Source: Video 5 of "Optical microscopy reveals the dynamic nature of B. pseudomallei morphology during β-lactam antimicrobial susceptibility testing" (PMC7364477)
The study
The authors use automated optical microscopy to follow live cells of drug-resistant and drug-susceptible B. pseudomallei strains in broth with or without amoxicillin-clavulanic acid, ceftazidime or imipenem, at concentrations below, at and above each strain's minimal inhibitory concentration (MIC).

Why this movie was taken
It follows strain MSHR1655 (resistant to amoxicillin-clavulanic acid, susceptible to ceftazidime) in cation-adjusted Mueller Hinton broth containing 16 µg/ml ceftazidime, 4 times its MIC, at 35 °C. Single panel, unstained, no fluorescent marker; cells are seen by contrast against the grey background. Images come from an oCelloScope, which scans a tilted image plane in a 96-well plate; a best-focused image is chosen from 10. The methods give growth readings every 20 min. The printed clock (hh:mm) runs from 00:01 to 27:41. No scale bar is visible.

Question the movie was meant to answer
Do the number, shape and size of the bacteria change during exposure to this ceftazidime concentration, and if so, how and when?

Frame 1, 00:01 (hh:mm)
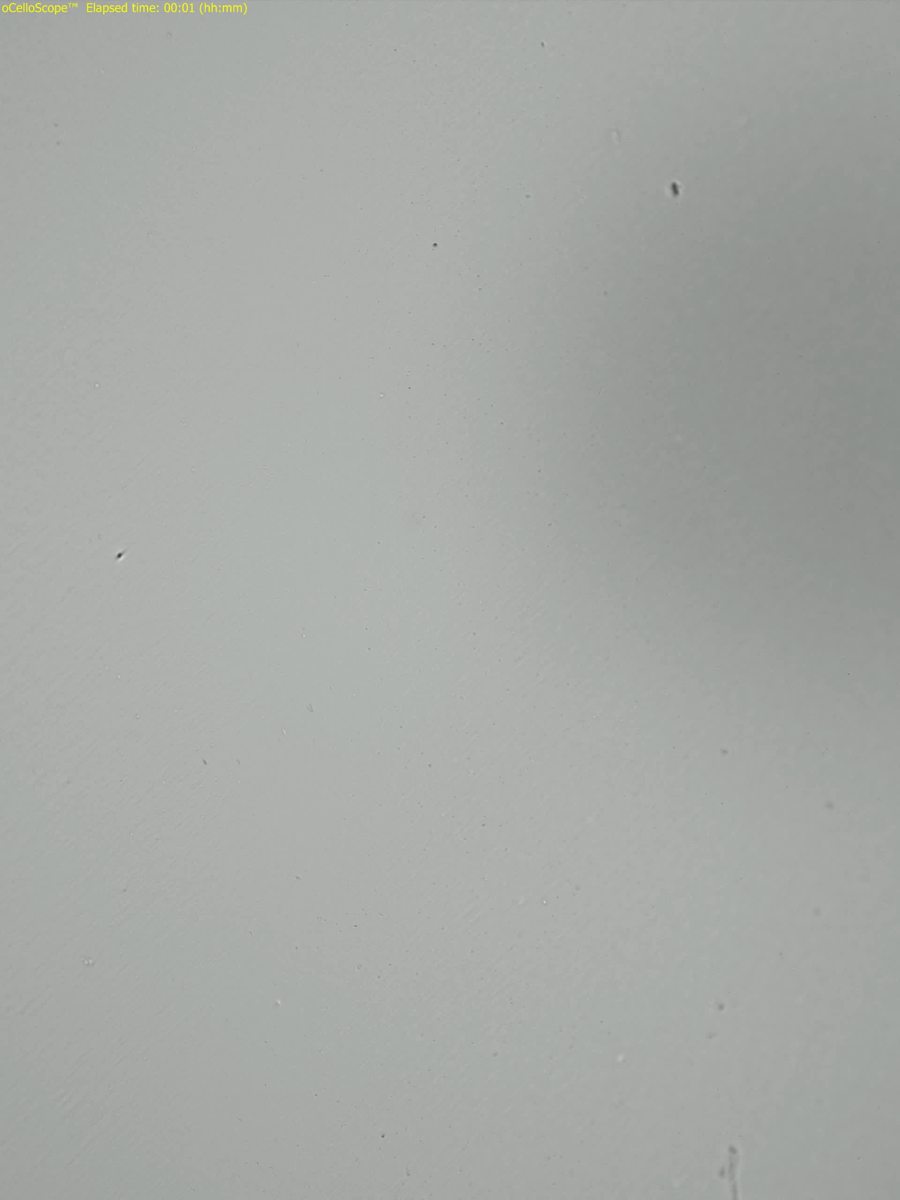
*Burkholderia pseudomallei* is a Gram-negative rod, normally a few micrometres long, held in shape by a thin peptidoglycan wall between its two membranes. A growing rod inserts new wall along its sides, then the division machinery builds a septum at mid-cell, where the transpeptidase PBP3 cross-links the new wall. From other work, ceftazidime enters the periplasm and acylates PBP3 preferentially, and it can also inhibit other penicillin-binding proteins at higher doses. The cell's main counter is the β-lactamase PenA. MSHR1655 resists amoxicillin-clavulanic acid yet remains ceftazidime-susceptible, so its resistance probably does not extend to efficient ceftazidime hydrolysis.

At 4 times the MIC, the movie tests whether the rods stop altogether, keep elongating without dividing, or lose wall integrity and lyse, each of which would change number, shape and size differently.

At one minute, the drug has had no time to reshape the cells, so this is the baseline. The population is a sparse inoculum: only scattered, isolated specks, with no chains, clusters or clear filaments. Some of the faint ones are probably single bacteria, barely resolved, many perhaps still suspended out of focus. The few larger dark bodies and the streak near the lower edge are more likely debris, and one frame cannot show which specks are alive.

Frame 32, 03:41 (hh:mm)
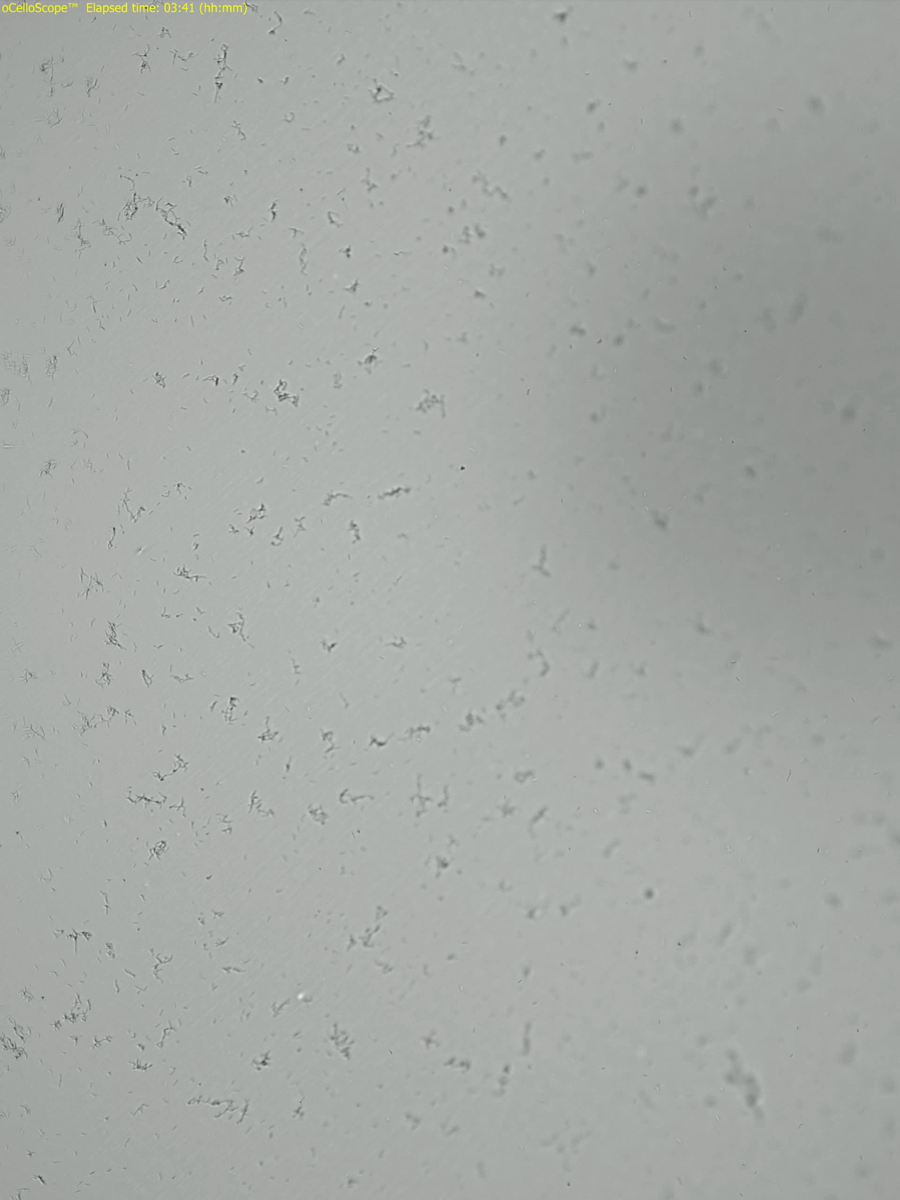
The bacteria are adding biomass despite ceftazidime at 4 times the MIC, and small groups are expanding in place while single cells lengthen only modestly. Until about 01:40, mostly short specks accumulate, roughly fivefold in 80 minutes. That is probably faster than division alone allows, so cells settling into focus explain much of it. By 01:41 a few groups of touching short cells are visible. From about two hours these enlarge on the spot, gain many more rod-like segments, and form branched-looking tangles by 03:41. Isolated rods are by then only about half as long again as at one hour.

This is too little lengthening to establish filamentation, because a normal rod also grows before it divides. The gain of segments within groups suggests that some early division continues, with daughters that do not separate. That would fit septa already under construction when PBP3 was acylated, although neighbours sticking or settling onto a group would look similar. The branches are probably several rods joined or crossing rather than true branching. No widespread loss of cells is visible, so mass lysis has not begun.

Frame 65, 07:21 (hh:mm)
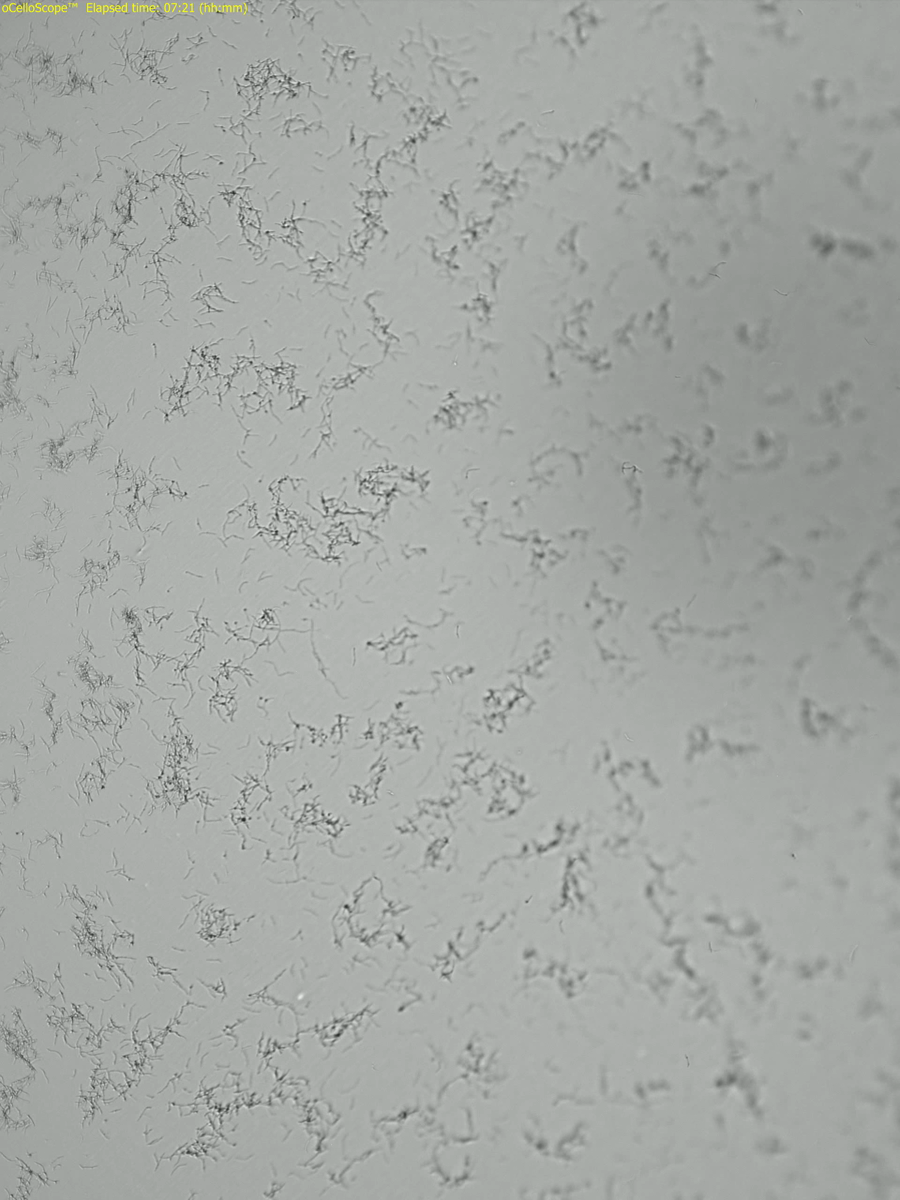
The bacteria now filament clearly while they keep making envelope and cytoplasm, so ceftazidime at 4 times the MIC has not yet stopped biomass growth. From 03:41 to about 06:20, isolated rods become thin filaments, the longest of them gaining more than half their length, and the tangles expand and join into open networks. This is the expected result of side-wall synthesis continuing while septation is blocked, probably through PBP3. Cell material rises nearly fourfold by 07:21, more than the isolated cells lengthen. The networks must therefore also gain length elsewhere: filaments inside them may be longer, passing cells may be caught, or some division may continue without separation.

Growth then levels off between about 07:00 and 07:40. From about 06:40, small dark rounded bodies multiply along filaments and at their ends. Some sit on isolated filaments where no crossing could mimic them, so they are probably bulges where the wall has weakened, an expected prelude to lysis in β-lactam-treated filaments. Filaments remain abundant, so mass lysis has not occurred.

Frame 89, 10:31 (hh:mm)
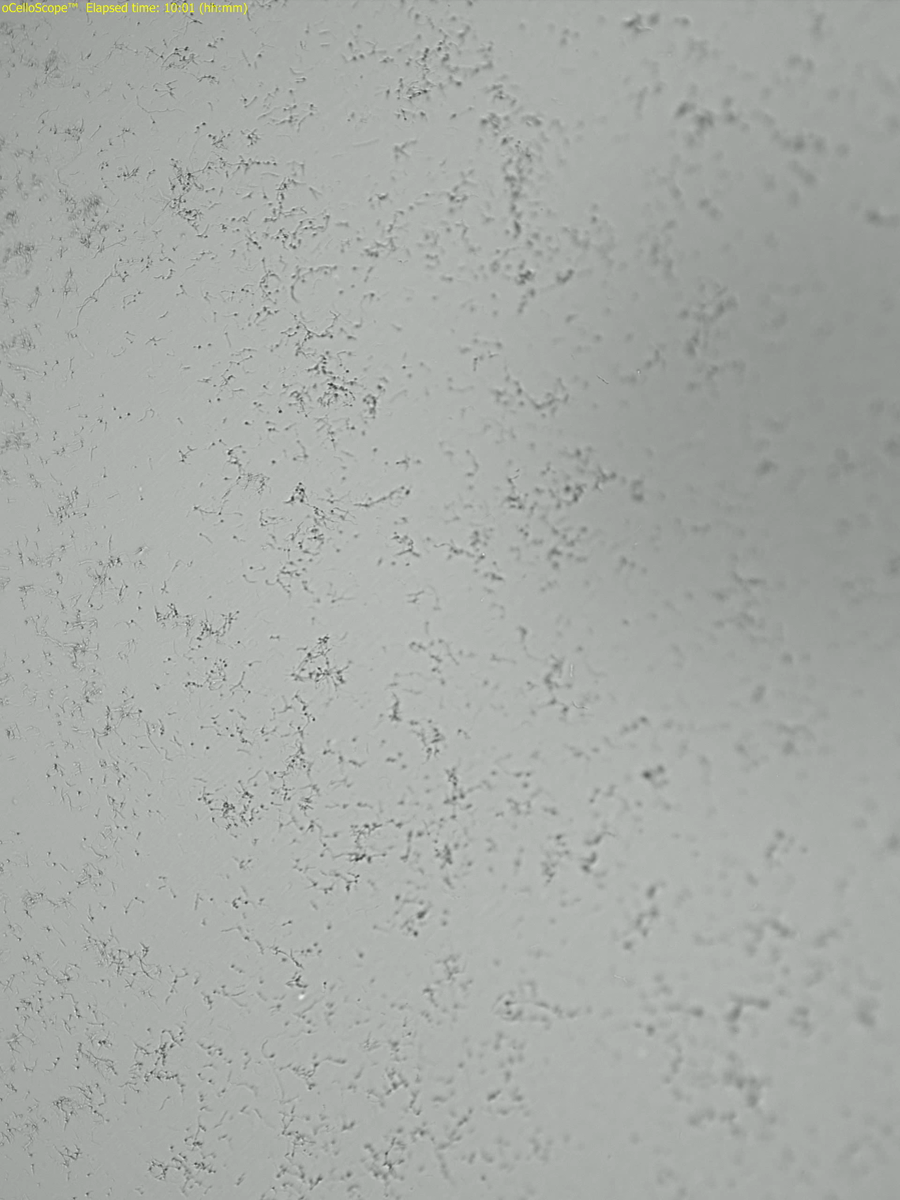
The filamented bacteria are now losing structural integrity: from roughly 08:00 the tangles loosen and break up, and by 10:01 on the printed clock most long threads have given way to short pieces and many dark, rounded bodies, some still attached to thin threads. The decline is gradual over about two hours, so cells are probably failing one by one.

The spread of dots strengthens the bulge reading at 07:21. In other Gram-negative rods, blocked septal synthesis with continuing wall hydrolysis opens weak spots, often at would-be division sites, where turgor pushes the membrane out before the cell lyses or rounds into a spheroplast. That probably happens here, perhaps with further PBPs inhibited. The thinning of thread material suggests lysis has begun, although drift and focus changes contribute.

More separate objects therefore does not mean more cells: many are probably fragments, ghosts or rounded cells, and their viability is unknown.

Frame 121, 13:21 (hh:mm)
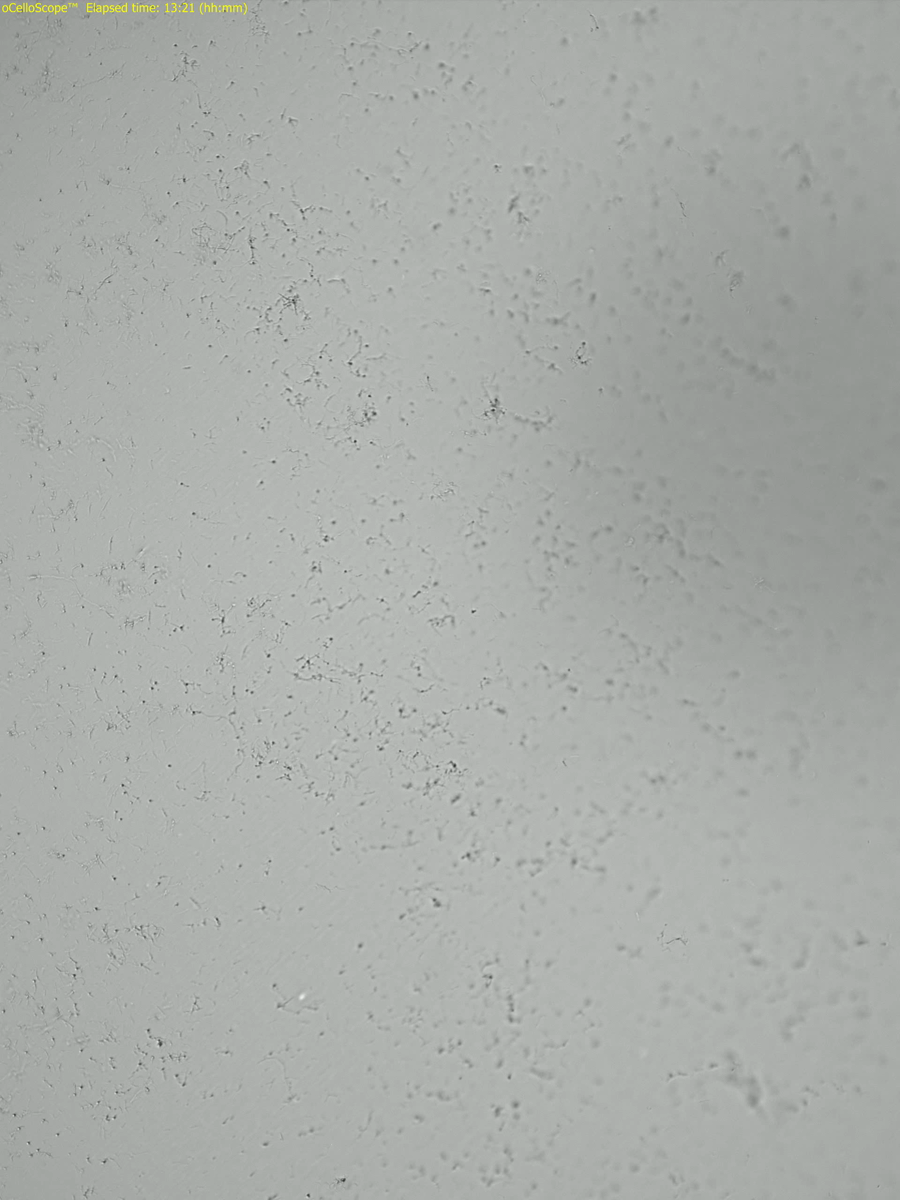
The population is now losing cell mass, as lysis outpaces whatever growth remains. From 10:01 to 13:21 on the printed clock, the clusters of rounded bodies and thread pieces thin out and break into smaller, scattered groups. More than half of the dark material disappears, and the rounded bodies also fall by about half. The loss runs through the whole interval, with about a quarter of what remains at 12:21 gone by 13:21, so cells are still failing at the end of it.

A bacterium stands out here because its dense cytoplasm refracts light differently from broth. When a bulge bursts, that content escapes and leaves a pale envelope, so the many faint threads and wispy tangles at 13:21 are probably ghosts, though thin living filaments could look alike. Whole clusters also shift between frames, so drift, detachment and focus account for part of the loss.

Dark dots and a few compact clumps remain. They may be spheroplasts, slow-growing cells that escape β-lactam killing because they make little new wall, or dead remnants. No renewed elongation or spreading growth is evident, so there is no sign yet of recovery.

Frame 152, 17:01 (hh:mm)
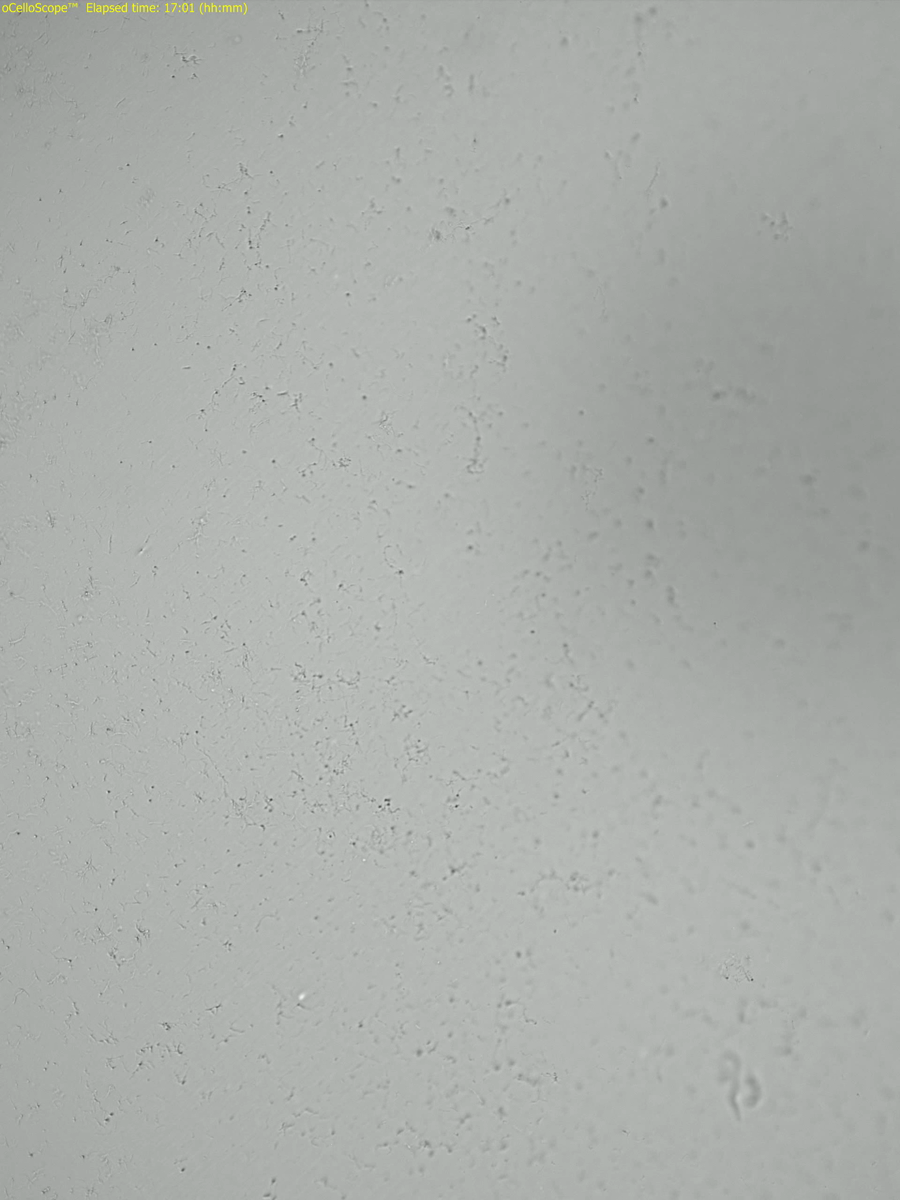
The bacterial population keeps losing dense cell material, with no sign of regrowth. Nearly half of what was visible at 13:21 is gone by 17:01, along with about half of the rounded bodies. Loss is faster up to about 15:20, when the remaining dark clumps loosen, shift and fade and one opens into a strand that persists. After that the decline is slower, leaving scattered dots, short pieces and faint threads.

Slow fading fits late lysis: spheroplasts and damaged filaments probably rupture or leak one by one, while the cells' own wall hydrolases and proteases may break down the empty envelopes. Clumps would then lose the cell bodies that held them together. Remnants also drift and leave focus, so the fall in visible objects overstates cell death.

Dark dots and short rod-like pieces persist, and some could be intact survivors. They neither lengthen nor seed expanding groups, so any survivors are dormant, still inhibited or too few to detect. Ceftazidime, or the damage it has done, apparently still prevents visible recovery at 17 hours.

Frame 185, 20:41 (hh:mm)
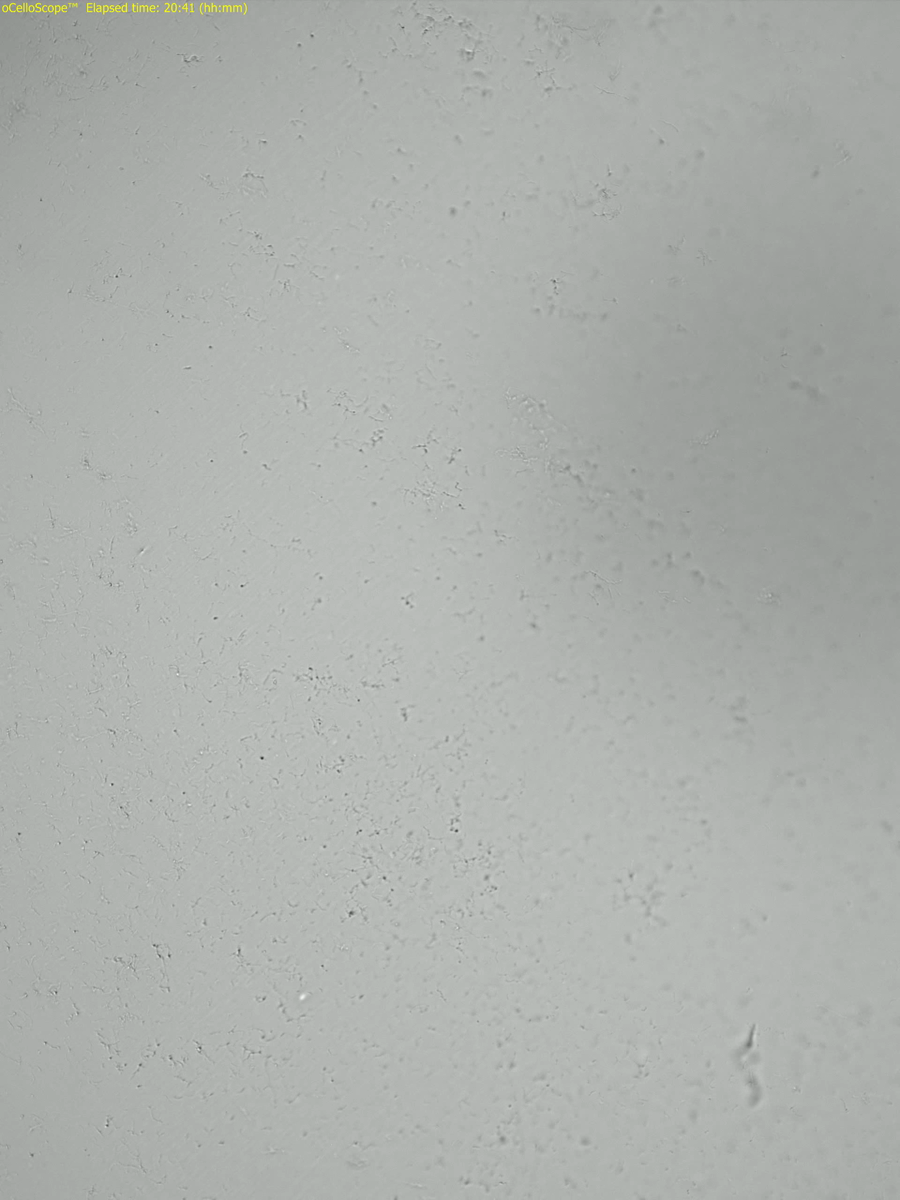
The bacterial remains keep losing dense material, now slowly, and no population regrows. Between 17:01 and 20:41, dark dots and short pieces become fewer and paler, leaving mostly faint wisps and a few compact bodies. This probably reflects the last spheroplasts leaking and emptied envelopes decaying.

Several groups drift across the field as loose units, gradually deforming, while some isolated objects stay put. Part of the local loss is therefore movement or defocus. The coherent drift suggests that the remnants are still tethered, perhaps by tangled envelopes or DNA released by lysed cells, though shared fluid flow could also carry them together.

A few small rod-like objects remain fixed for hours without lengthening or dividing, so they are dormant, dead or debris. PenA-mediated hydrolysis or slow ceftazidime breakdown in warm broth could eventually permit recovery, as could a resistant mutant, but no expanding group shows any of these by 20:41.

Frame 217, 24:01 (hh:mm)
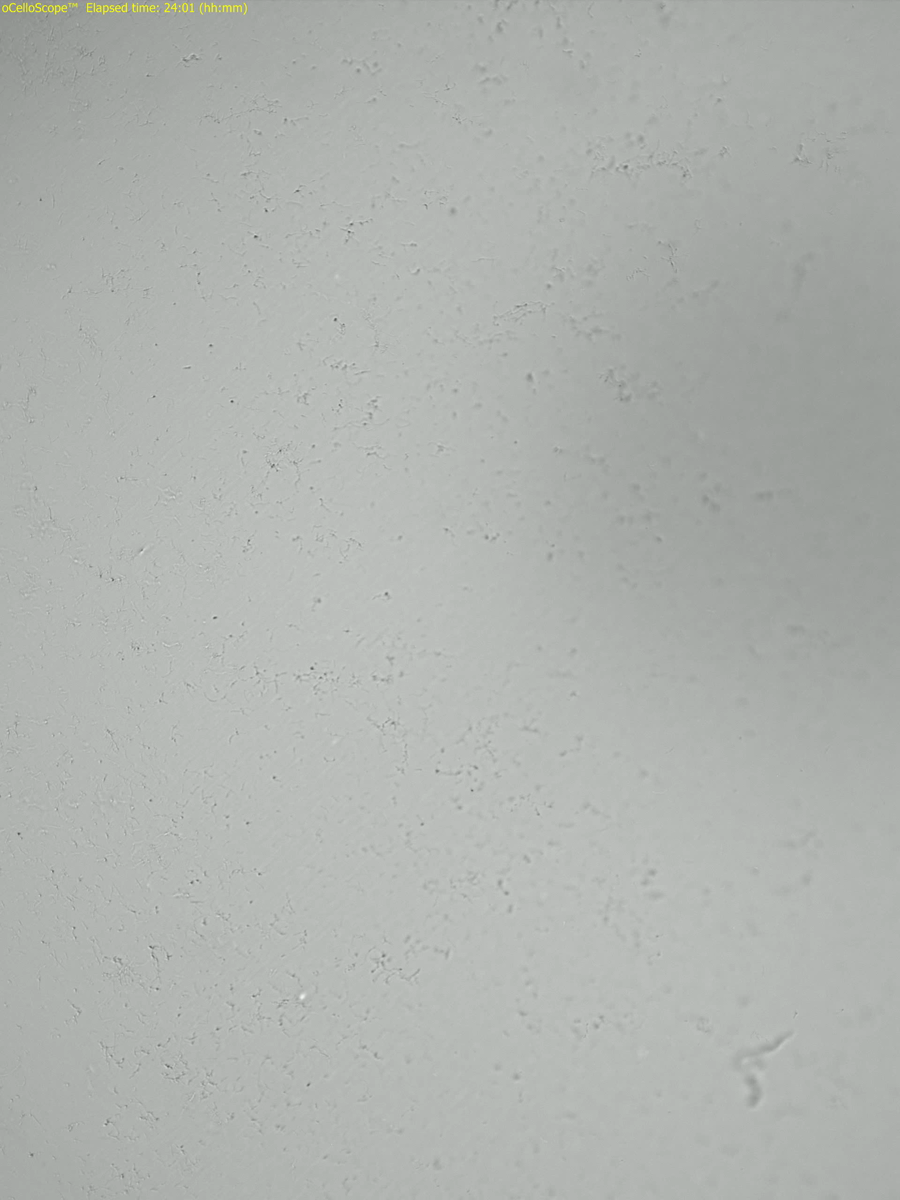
The bacteria show no recovery by 24 hours, and what continues is mainly slow dispersal and decay of the remains. Between 20:41 and 24:01, dark bodies become slightly sparser. One loose strand of remnants moves steadily as a unit for over two hours, bending and fading without gaining material, while several dots and a short rod keep their places, probably stuck to the well floor. This supports tethering by envelopes or released DNA, with fluid flow carrying the unattached material. Some tangles look sharper at 24:01, but these appear as groups drift or refocus, so they are not evidence of filament growth.

Ceftazidime slowly hydrolyses in warm broth, but starting at 4 times the MIC it must lose about three quarters of its activity before reaching the MIC. Enough probably remains, or too few cells are viable, for regrowth to be visible. Dormant survivors cannot be excluded; subculture in drug-free broth would distinguish them from dead cells.

